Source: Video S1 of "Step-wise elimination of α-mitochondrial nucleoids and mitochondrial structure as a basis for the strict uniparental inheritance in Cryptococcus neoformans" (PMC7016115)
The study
The authors mix a and α cells of this basidiomycete yeast on hay-cube agar so that they mate, and use fluorescence microscopy, single-cell PCR and gene disruption to study how mitochondrial DNA from the two parents behaves in the zygotes.

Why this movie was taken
It illustrates the method for the single-cell PCR. Mating is hard to synchronise and the population is mixed, so individual zygotes are selected with optical tweezers (a laser trap) for harvest into PCR tubes. Unmated cells are round yeast cells; early zygotes are dumbbell-shaped and later ones grow a hypha. A buffer with 1% BSA and 0.05% Triton X was used to handle the sticky filamentous zygotes. Single transmitted-light colour view, no fluorescent marker visible; the strains and zygote stage are not stated. Real-time video, no printed clock, frame interval not given. The bar at lower right is labelled 50 pixels; its length in µm is not given.

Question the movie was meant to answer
How does a selected zygote behave, relative to the cells around it, when it is handled with optical tweezers?

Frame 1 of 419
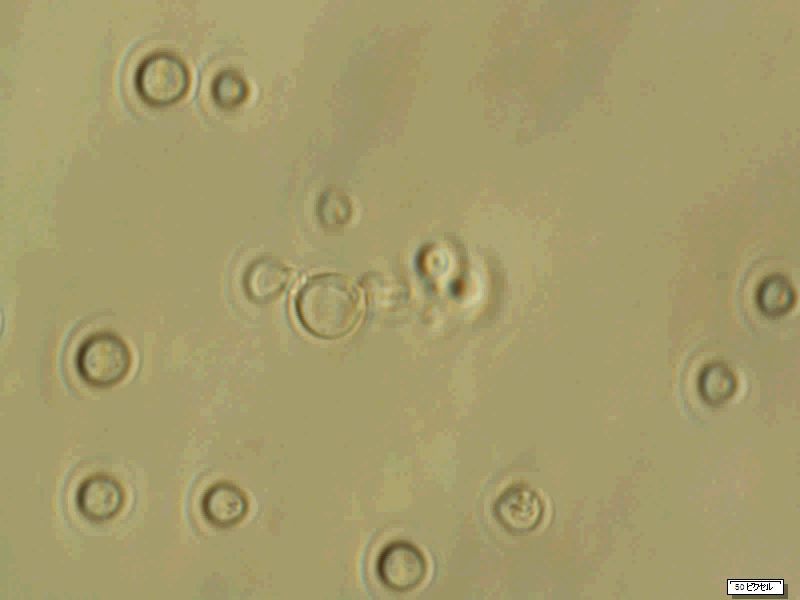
This is a mating population of Cryptococcus neoformans in which most cells have stayed single and a few have fused. On mating medium, a and α cells exchange pheromones, one sends out a conjugation tube, and the walls and membranes merge so that two parental cytoplasms, each with its own mitochondria, share one zygote. In this species the nuclei usually remain separate as the zygote grows a dikaryotic hypha, and mitochondrial DNA usually comes to be that of the a parent. Reading the mitochondrial genotype of one zygote means isolating it from unmated neighbours, and a laser trap can do this because cells refract light more strongly than the buffer around them.

At present the round cells lie apart, as expected of unmated yeast, and their differing sizes probably reflect different stages of growth and budding. The likely zygote is the group at the centre, where a pear-shaped cell tapers through a narrow neck to a large round cell. Blurred material on the large cell's far side leads to refractile bodies above or below focus, perhaps a hypha tilted out of plane or simply adhering cells. The neck could also belong to a bud, and a single still cannot show whether these parts are joined or whether the trap is holding them.

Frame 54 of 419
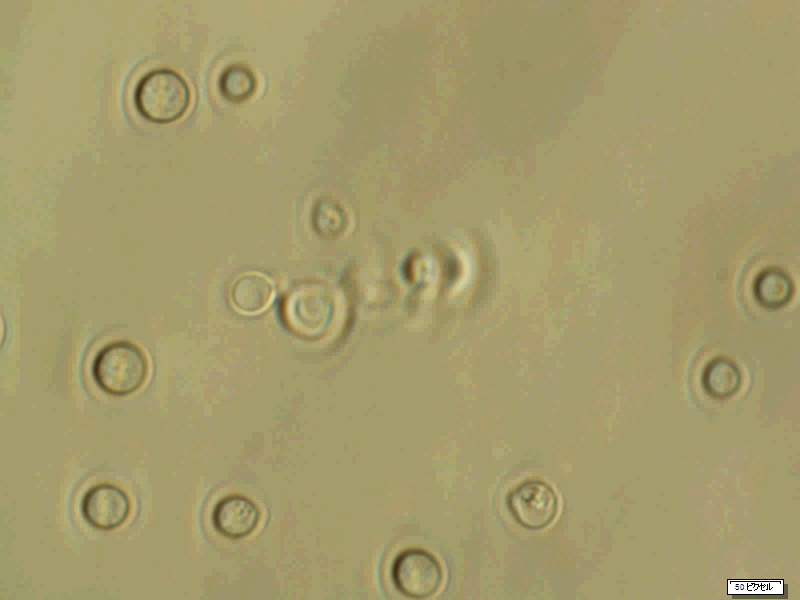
The selected zygote jerks as one body, so its parts are mechanically linked. Near frame 49 the pear-shaped cell, the large cell and the bodies beyond all shift within about two frames, by roughly a third of the large cell's diameter, in the direction of the pear-shaped cell, while nearby single cells stay put. The group also shifts or tilts in depth: it fades just before the jump, and afterwards the large cell loses focus and the small cell's rim sharpens, although the single cells stay in focus. So sudden a shift of one body is probably the trap taking hold, though the beam is not visible; a local current is less likely.

Earlier, a sweep of focus blurred all the single cells together, suggesting they have settled near one level, and revealed the large cell's far side. A narrow neck leads from it to an elongated segment bearing a small round knob, then a constricted joint leads to a second, angled segment that ends at two round cells. The blurred material is therefore a cellular chain lying out of plane. Elongated segments suit a short, tilted hypha, while constrictions between cells are typical of Cryptococcus pseudohyphae [PMC9815591]; whether the joints hold septa or bud necks is not resolved. No growth is evident.

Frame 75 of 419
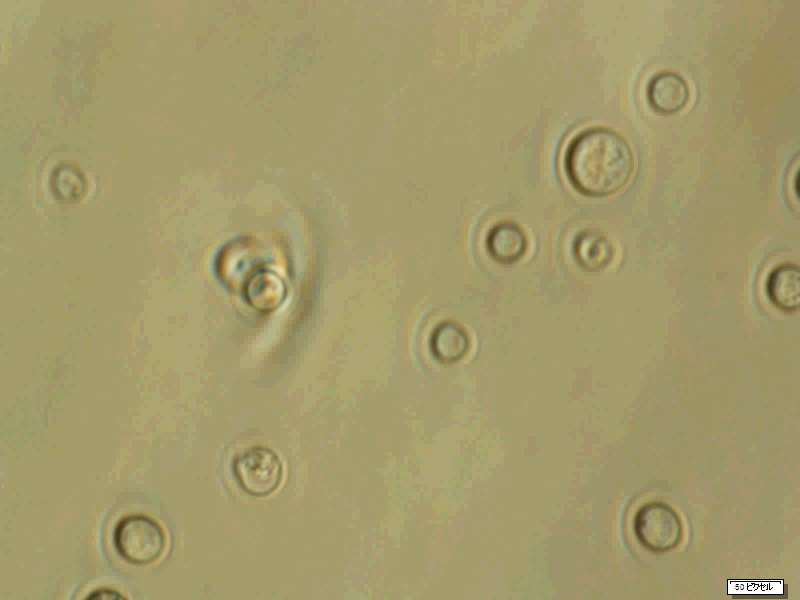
The optical trap now holds the zygote while its unmated neighbours are carried away, so the link between its parts bears a pull through the fluid. First the zygote turns within a stationary field: the small cell stays in place while the large cell and the refractile bodies beyond draw in and overlap it. This shortening is probably the long body tipping upright, not contraction; elongated bacteria in other traps likewise align with the beam.

Then the round cells all sweep past by nearly the same distance, keeping their spacing, while the small cell hardly moves. They are probably resting on the chamber floor as the stage moves. A zygote stuck to that floor would have gone with them, so the buffer has probably kept its sticky wall free. This strengthens the earlier reading of a trap taking hold. The oval cell beside the zygote is left behind, so it was never attached. The trailing blur could still be hypha, buds or adhering cells.

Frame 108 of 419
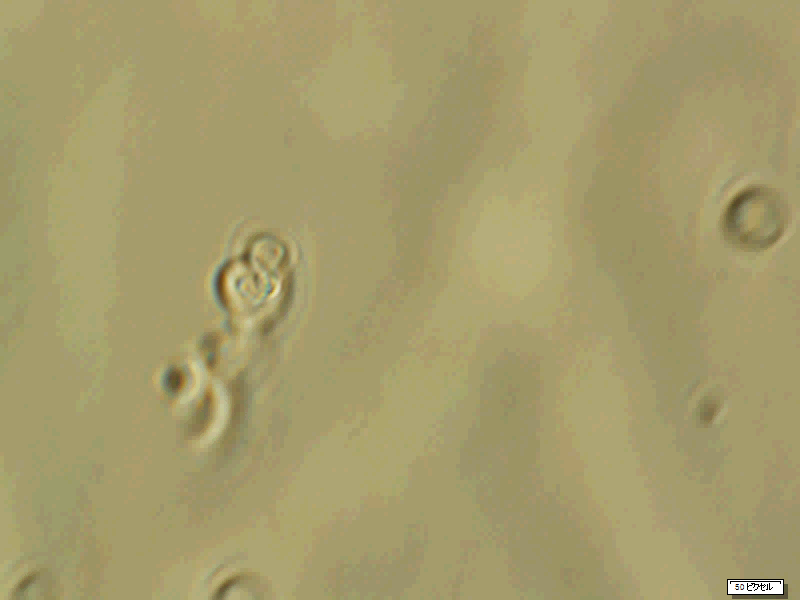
The zygote now trails in the flow like a weathervane, held at its two-cell end, while its unmated neighbours are swept away. Even while those neighbours are nearly still, the zygote keeps turning, bringing the small cell over the large one, probably as the trap settles it. Once the neighbours start moving, slowly and then fast, the blurred part swings out and trails in their direction. The small cell comes to project from the opposite, upstream side. Drag on a body held near one end would do this, so the change is passive reorientation, not growth.

The large cell stays almost in place, so the grip probably lies in or near it, not in the small cell alone. From it a narrow stalk leads to several curved bodies that stay attached under drag. This favours a hypha or budding chain over loosely adhering yeast, though the tail is too defocused to show septa. Single cells cross the tail's end and continue with the others, so none sticks; they probably pass at another depth.

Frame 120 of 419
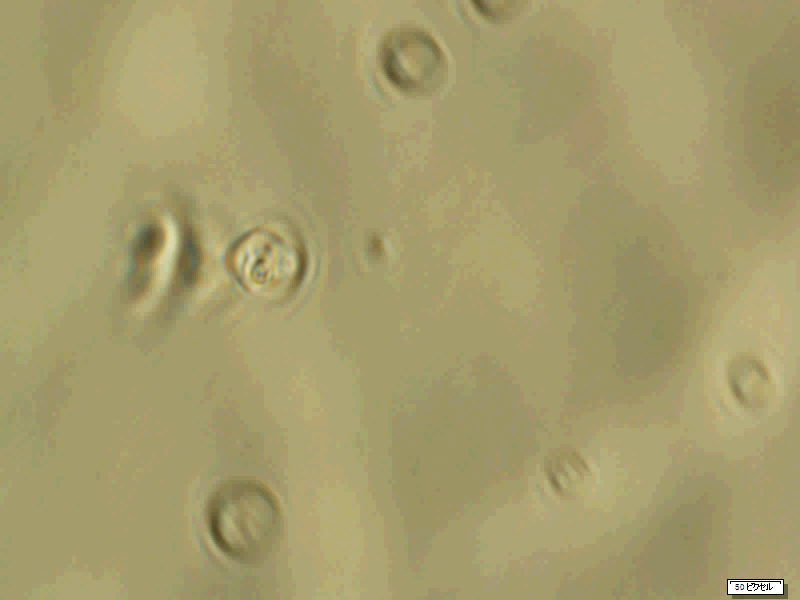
The trapped zygote swings its tail round to follow a change in flow direction, again behaving as a passive body tethered at one end. The unmated cells first keep their earlier heading, then pass more sideways, and finally veer off obliquely, keeping their spacing. The tail barely turns at first, then sweeps through roughly 60 degrees behind them, and still lags their direction by about 50 degrees at the end. At this scale inertia is negligible, so the lag probably reflects the time drag needs to carry the long tail around its pivot. The tail stays connected throughout, a further sign of firm attachment.

The small cell stops projecting and the pair merges into one rounded outline, centred near where the small cell had been. The two cells have therefore probably stacked along the optical axis rather than fused further. The outline as a whole has moved by about half the large cell's diameter toward the side the flow now runs to, so the new drag has probably pulled the held end a little way off its earlier position. The tail blurs more, consistent with tilting out of plane, so hypha and bud chain remain indistinguishable.

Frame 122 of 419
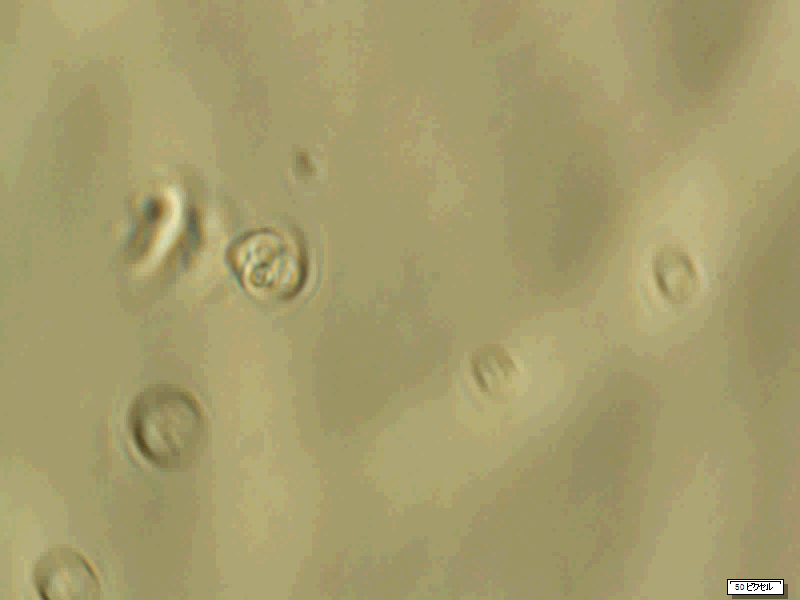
The zygote's tail goes on turning to follow the flow while its two-cell end stays fixed in the trap, which supports drag acting around a pivot. The unmated cells all drift obliquely together, and the tow shows no real slowing once a missing frame in the first half is allowed for. The tail swings the same way by about 20 degrees at a fairly steady pace. It still points more than 30 degrees short of the neighbours' heading, so it has not yet caught up, as expected if drag rather than any cell activity turns it.

At the held end, the outline becomes slightly more angular and the rounded profiles inside it stand out more. These could be the stacked small and large cells with their vacuoles, tilting a little as the tail pulls; without a marker, they cannot be identified. Nothing suggests growth or further fusion, and the tail remains too blurred to tell hypha from bud chain.

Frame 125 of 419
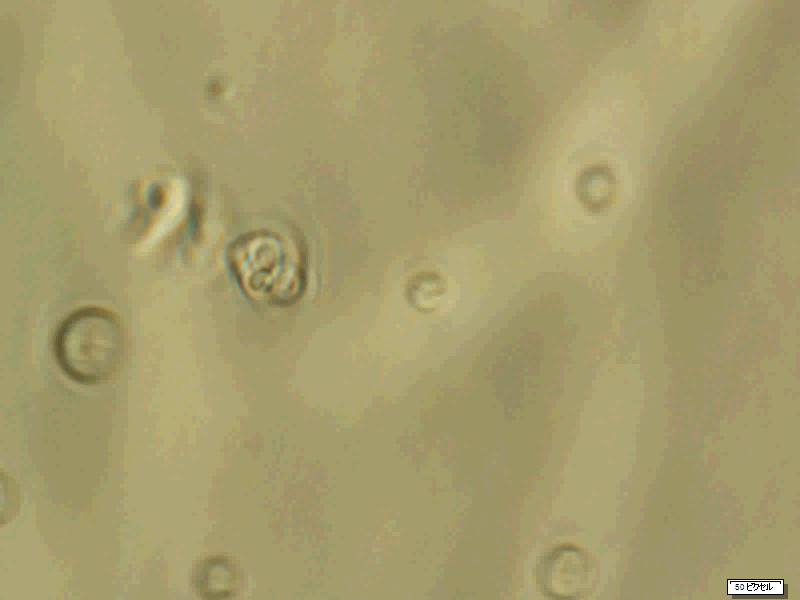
The trap keeps its hold on the zygote as its unmated neighbours leave, and drag turns the tail by another 8 or 9 degrees before the turning stops. The neighbours travel farther than the width of the held end. They keep an even pace and one heading at first, then their path flattens by more than 20 degrees and slows by about a quarter. That change brings the flow almost into line with the tail, so drag has little leverage left to turn it, as expected of a passive body pivoting in the trap. The neighbours look oval or striped while moving fast but round again at the end, so those shapes were motion smear, not changes in the cells. The single cell just upstream of the zygote begins to fall behind the others.

A small rounded profile now bulges from the held end, opposite the tail. It is probably the small cell partly re-emerging from over the large one as the tail's pull tilts the body. That supports stacking rather than further fusion, although a vacuole or a bud could look similar. The tail remains attached but too blurred to identify as hypha or bud chain.

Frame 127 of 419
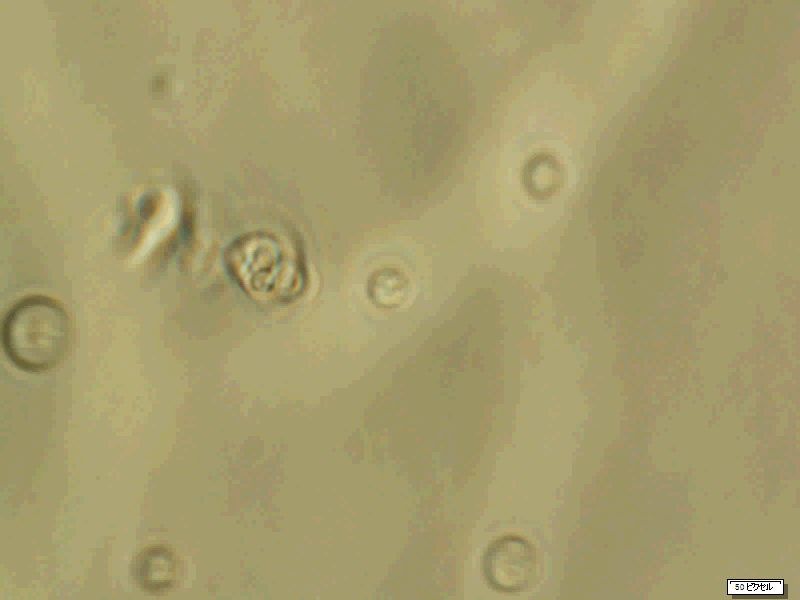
The zygote keeps its place in the trap while its unmated neighbours drift away at a nearly even pace, and the tail reverses its swing. The neighbours' path has flattened further, so the tail, which had been turning the other way until a few frames ago, now comes back by about 8 degrees toward their line and is still some 12 degrees from it. A swing that reverses as soon as the flow crosses the tail's axis is what passive drag would give. The held end hardly moves. The rounded bulge opposite the tail persists, so it is unlikely to be a flicker, but it does not enlarge as growth would require.

One round cell does not keep pace: the neighbour just upstream of the zygote covers only about 70 percent of the distance the others do. Probably the held zygote slows the fluid in front of it, and this loose cell, perhaps suspended off the floor, feels that. A different depth could also explain it. It does not speed up toward the zygote, so nothing suggests that the trap is drawing in a second cell at this distance.

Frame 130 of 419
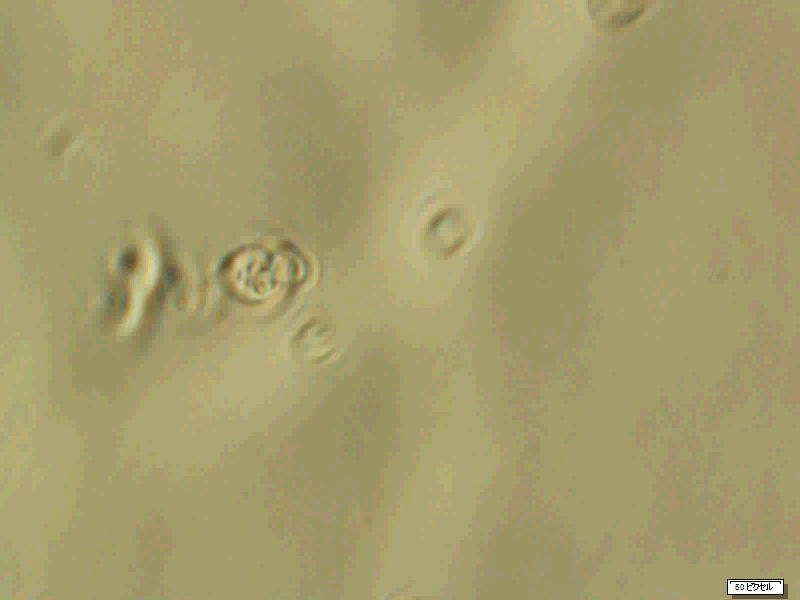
The zygote turns in the trap almost as one stiff piece, and its two held cells come apart in profile. The tail swings steadily by about 25–30 degrees over this interval, faster than in the previous one, yet still falls short of the neighbours' heading, which has itself become more oblique. Opposite the tail, the earlier bulge swings in the matching sense and becomes a distinct, rimmed small cell beside the large one. A vacuole would not project like this, and growth would not be this quick. This is probably the small cell tilting out from over the large one, so the two were stacked.

The near unmated neighbour passes less than its own diameter from the held end without sticking or being captured. It lags at first, takes a slightly steeper path than the others, then matches their speed. Fluid slowed and diverted by the zygote would do this, whereas a fixed difference in depth should keep it slow throughout. The trap thus stays selective even at this close range.

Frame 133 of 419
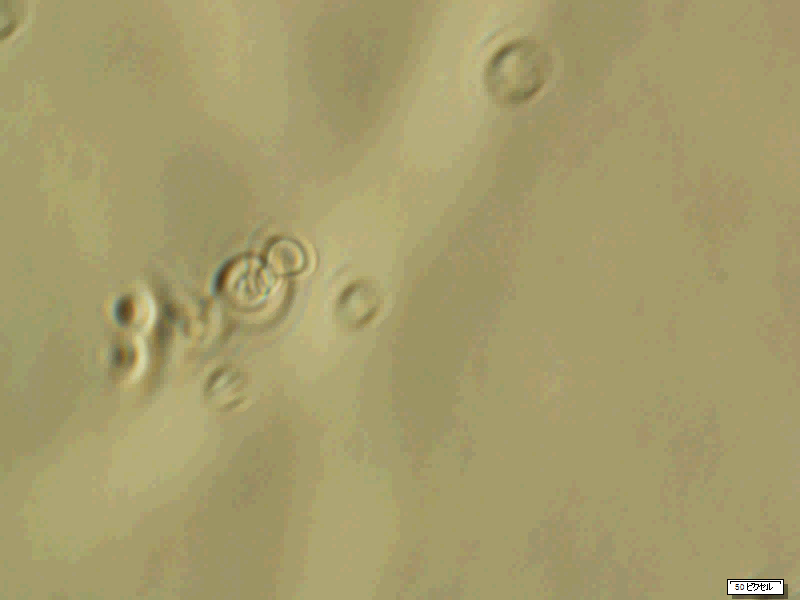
The trapped zygote keeps turning under drag, and its tilt now shows it to be more of a string of cells than a smooth filament. The tail swings steadily by roughly another 15–20 degrees and nears the neighbours' heading. The small cell turns in the matching sense and ends with a complete rim, overlapping the large one only at their junction. Their separation in profile further supports stacking over fusion. Behind the granular large cell, a wider rounded outline emerges. It could be a third cell at another depth, so "two-cell end" may be too simple, though a defocused rim could look similar.

The tail's end resolves into two adjoining round bodies, which favours budded or attached yeast there over a tubular hyphal tip. The stalk could still be a short hypha.

The near neighbour passes the held end uncaptured, covering slightly less ground than the others on a shallower path, while the next one slows a little as it approaches. Fluid held back and diverted around the zygote would probably do this.

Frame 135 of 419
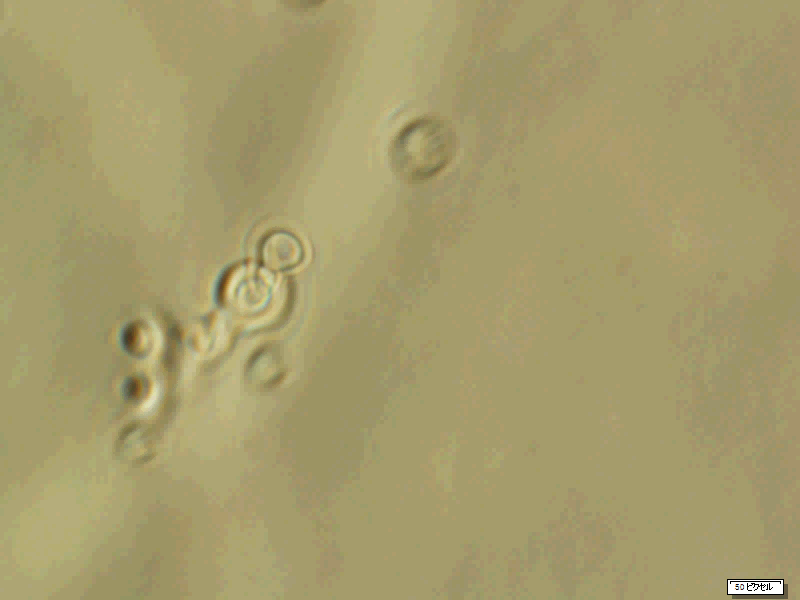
The zygote has almost reached the orientation set by drag while staying fixed in the trap. Its tail turns by roughly another 10 degrees, nearly all of it in the first half, although the tow keeps an even pace once a missing frame there is allowed for. The turning therefore slows because the tail now lies within a few degrees of the neighbours' path, where drag has little leverage left to turn it.

Opposite the tail, the small cell swings the matching way and stands out further, with a complete rim, which again favours untilting over growth. The wider outline behind the large cell now tapers into the lobed stalk. It is therefore probably a real part of the zygote, a cell or a neck, rather than just a defocused rim. The two round bodies at the tail's end remain distinct, but no septa or bud necks are resolved.

One unmated cell passes beside the stalk and another beside the tail's end. Both keep pace with each other on slightly shallower paths than the distant cell, so neither sticks, and the apparent extra tail cell is only a passer-by.

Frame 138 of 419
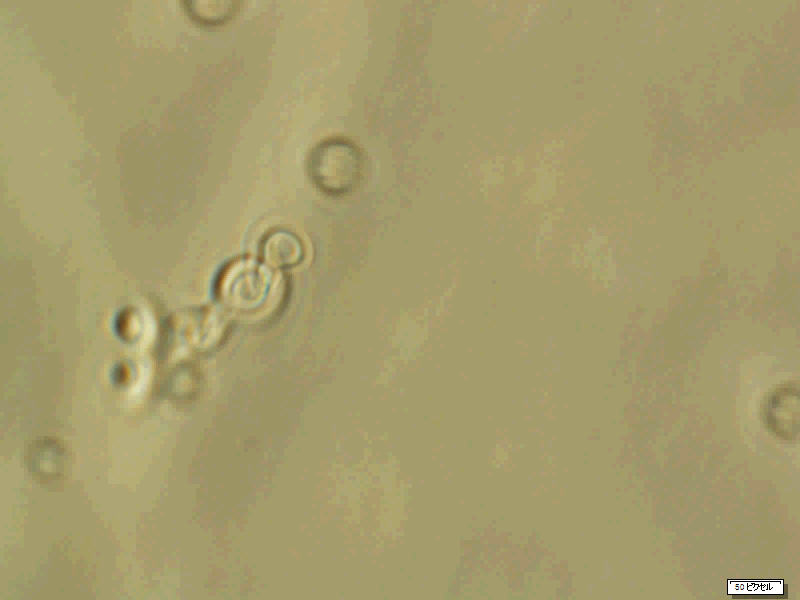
The zygote begins to swing back as the flow changes direction again, which is further evidence that its heading is set by drag rather than growth. The unmated cells first keep their oblique course, then slow by about a third and turn through roughly 45 degrees. The tail turns another couple of degrees the old way, stops, and then reverses by about 8 degrees, ending well short of the new heading. The near-alignment of the last note was therefore short-lived.

The held end hardly moves and the small cell shifts only slightly in the matching sense. The tail may bend a little at the stalk, or the body may be tilting; this change is too small to decide.

The two round bodies at the tail's end travel together through the reversal, so they are firmly attached to the zygote. The passer-by beyond them has pulled clear, confirming that it was loose. Another neighbour now lies against the stalk in projection but still nearly keeps pace, so it has not stuck.

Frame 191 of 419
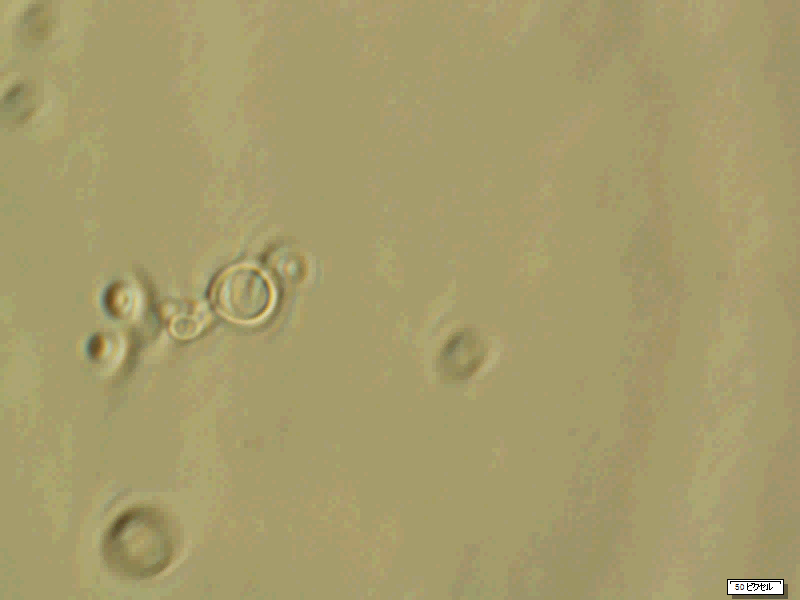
The trap keeps the zygote through a longer tow that changes heading again and again, and its grip now appears to centre on the large cell. Each time the unmated cells veer, the tail swings after them and arrives several frames late: about 45 degrees to one side, back again, and across once more. During a long straight stretch it settles within roughly 10 degrees of their path. In the last few frames the flow turns by about 45 degrees; the tail has begun to follow but is still more than 20 degrees short. The small cell swings in the matching sense around the large cell. The large cell itself shifts sideways with the flow, by up to about half its diameter, and returns when the tow straightens. An elastic hold would do this, although the trap may also have been steered.

The large cell comes into sharp focus as the small cell blurs, so the body has probably tilted. Its single clean rim makes the suspected third cell behind it more likely a defocused outline. The stalk resolves into a small oval joined by a narrow neck, either a small cell or a curved hyphal segment seen partly end-on. The two end bodies stay attached, while the neighbour that had overlapped the stalk is gone and another passes beside the large cell and stalk uncaptured. Passing cells mostly show dark, soft rims where the large cell's is bright and crisp, so the zygote probably rides at a different depth from theirs.

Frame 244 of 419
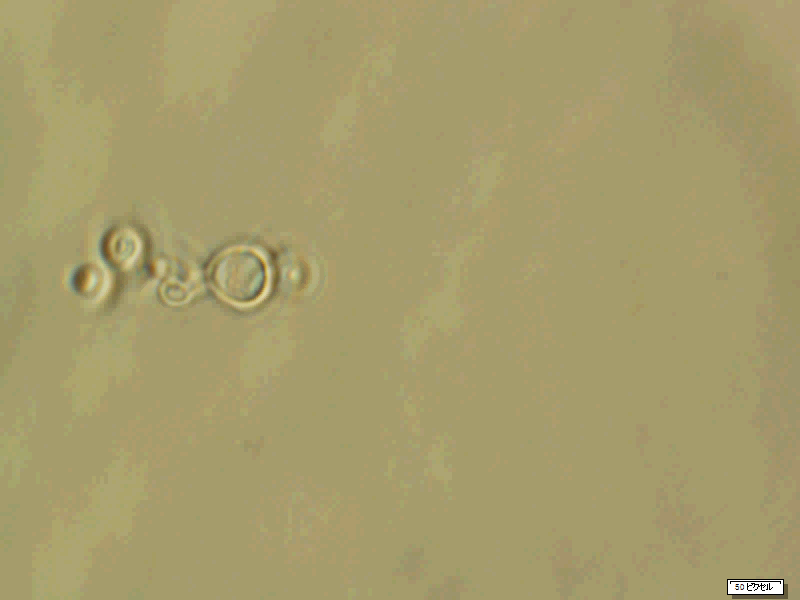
The trap has now isolated the zygote: the last blurred unmated cells leave early, and none comes back into view. The zygote has been carried to a cell-free area or depth, and its attached bodies come with it. Harvesting needs this separation, because a stray yeast in the tube would add its own mitochondrial DNA to the PCR.

The tail swings one way, then by about 70 degrees to the other side, then back, and almost settles. Inertia cannot sustain such swings at this scale, and they follow changes in the tow: the defocused shading of the chamber, which moved in step with the unmated cells while those were in view, changes heading before each swing and then runs straight. The large cell is briefly displaced by about half its diameter during one oblique tow, then returns and stays put, which supports a grip centred there.

The small cell hardly follows the later swings, so the body is not fully stiff: it probably flexes at the stalk, rolls, or both. The large cell now tapers toward the stalk, which curves on to the end bodies. This favours wall continuity, but without visible septa, hypha and bud chain remain unresolved.

